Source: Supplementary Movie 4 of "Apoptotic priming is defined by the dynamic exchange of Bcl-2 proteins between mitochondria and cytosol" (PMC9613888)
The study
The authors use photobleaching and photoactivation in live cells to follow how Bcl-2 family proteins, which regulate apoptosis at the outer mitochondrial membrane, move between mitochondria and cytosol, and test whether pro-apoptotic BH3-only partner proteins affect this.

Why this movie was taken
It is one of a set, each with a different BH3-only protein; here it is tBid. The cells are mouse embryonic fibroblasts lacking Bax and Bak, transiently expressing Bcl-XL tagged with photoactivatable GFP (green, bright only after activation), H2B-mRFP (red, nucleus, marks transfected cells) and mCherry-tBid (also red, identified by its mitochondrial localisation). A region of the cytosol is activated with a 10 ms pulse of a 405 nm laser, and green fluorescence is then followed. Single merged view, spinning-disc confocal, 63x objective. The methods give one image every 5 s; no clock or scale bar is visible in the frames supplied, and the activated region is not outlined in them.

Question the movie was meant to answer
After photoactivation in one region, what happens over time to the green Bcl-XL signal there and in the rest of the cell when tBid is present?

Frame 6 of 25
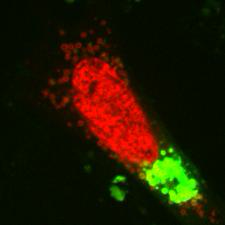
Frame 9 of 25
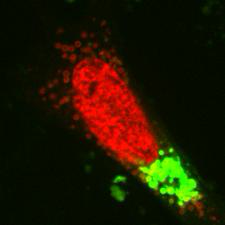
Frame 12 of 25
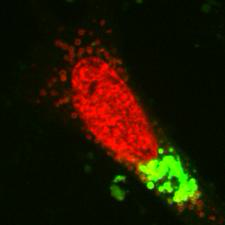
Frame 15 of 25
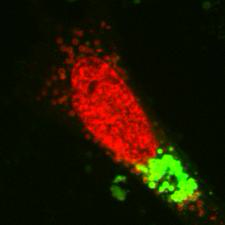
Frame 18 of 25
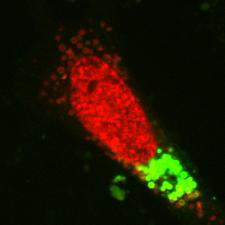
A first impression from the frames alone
Activated Bcl-XL stays on the mitochondria where it appears, with almost no exchange between organelles. Frames: the PA-GFP pool stays on the lit mitochondria for about 95 s while they move. The opposite pole and the dim outer neighbours do not catch up, although they carry tBid too. Established: Bcl-XL alone can shuttle between mitochondria and cytosol. Inference: tBid locks Bcl-XL to the outer membrane. The acceptor mitochondria are present but receive little, so release rather than capture is the likely limiting step. Saturation and the single cell weaken the case.

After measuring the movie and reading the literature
TBid keeps activated Bcl-XL on its mitochondria
In the one cell filmed with the death-promoting protein tBid, the lit-up protective protein Bcl-XL stayed on the mitochondria where it was lit instead of spreading within two minutes, which is what the source paper reports for 40 cells.

Bcl-XL protects cells from apoptosis on the outer mitochondrial membrane and normally exchanges with the cytosol. The first reader saw that, with tBid present, freshly activated Bcl-XL stayed where it was lit. That is correct for the one cell filmed, and it is the result the movie was made to show.

What was not tested comes first. The movie has one cell, a saturated source and no bleaching control, and it cannot separate release from capture. Clipping the Bcl-XL-alone movie to similar or greater saturation raised its apparent source retention from 0.45 to as much as 0.94. The source curve, about 80% after 95 s, is therefore weak evidence alone.

The unsaturated surroundings carry the conclusion. In the tBid cell the source's share of new green went from 0.89 to 0.93, and all six analysis settings agree. Opposite-pole mitochondria gained one or two grey levels at most, against a source mean of 137. With Bcl-XL alone the share fell from 0.75 to 0.44 and distant mitochondria brightened about threefold; it still fell under every clipping level. Retention appeared in three of three Puma, Bim and Bad cells, clearly with Puma and more weakly with Bim and Bad. It was absent in the Noxa cell. A faint haze outside the source in frame 6 shows that containment is not complete.

The mechanism comes from the paper: 40-cell loss curves, tBid mutants that do not slow recovery, and a groove mutant of Bcl-XL that exchanges faster. The first reader's main refuting test had thus been done, by photobleaching, and the idea survived. 'Locks' is too strong, because loss and recovery continue slowly with tBid. That release rather than capture is limiting remains inference.

One alternative is not discussed in the text I searched. Mitochondria are short and round in the tBid cell and long in the alone and Noxa cells, so blocked spread along connected tubules could contribute. Against this, apparently separate tubules in the Noxa cell turn green, and the Puma cell retains as strongly without swollen rings. I give shape a minor role at most.

Verdict: a real observation, already the central claim of the source paper. Earlier work on Bax exchange, cBid-Bcl-xL complexes in membranes and tBid-Bcl-XL binding in cells is consistent with it. What is left is a small acceptor-side measurement that agrees with the authors.

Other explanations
Display saturation: substantial for the source curve; the clipping simulation can make a losing cell look retaining (0.45 to 0.94). It does not reproduce the lack of acceptor gain. About 5% as the main cause.
Photobleaching: lowers signal, so cannot create source retention; it could hide weak acceptor gain, but all cells were imaged similarly and the alone and Noxa acceptors still brighten. Bystander green objects fall to 0.61 here and 0.31-0.73 elsewhere, but are not paGFP. Untested.
Fragmented mitochondria blocking spread along a network: for, the tBid cell has the shortest objects and the alone and Noxa cells the longest (area-weighted skeleton 20 tBid, 61-85 Puma/Bim/Bad, 122 alone, 207 Noxa; crude, n = 1 each), so shape does sort with retention across these six cells. Against: in the Noxa cell, tubules beyond the nucleus, apparently separate in the plane, turn green (1 cell); the Puma cell retains as well as tBid without swollen rings; groove mutants matter, although mutant tBid may also leave shape unchanged. About 10% as a substantial contributor, under 5% as sole cause.
Failed capture by tBid-loaded acceptors: not excluded; about 10% as a contributor.
Single-cell chance: against it, 40 cells per condition in three experiments.

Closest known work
PMC9613888 (source; opened): nearest; same movie and conclusion, with mutants. Left as new: only an acceptor-side measurement of the published movies, which agrees with it.
PMC3594749 (opened at passages): photoactivated Bax, with association and dissociation in separate regions; Bcl-XL in cytosol-mitochondria equilibrium. Differs: Bax, not tBid with Bcl-XL.
PMC5509671 (opened at passages): cBid-Bcl-xL complexes stabilised in membranes. Differs: purified proteins, model membranes.
PMC6414199 (opened at passages): tBid-Bcl-XL binding in live cells needs BH3 h2/h4 residues and is displaced by ABT-263. Differs: FRET, not mobility.
PMC8762556 (abstract only): tBid can permeabilise mitochondria without Bax/Bak; bears on the shape rival.

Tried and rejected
Source-retention curve as stand-alone evidence: rejected after the clipping simulation. Exponential fits: unconstrained for tBid (327 s, plateau 0), Bad (232 s) and Puma (970 s); my 46 s for the alone cell is slower than the paper's mean near 17 s, since my region is larger and partly saturated. Bystander bleaching correction: objects are not paGFP and decay differently between movies. Never-saturated pixels: selection bias. Rise beside the source (23 to 38): region includes bright source mitochondria at its edge, not read as capture. Shape against retention: six cells, not a test. Green inside the red nucleus: excluded as compressed and noisy.

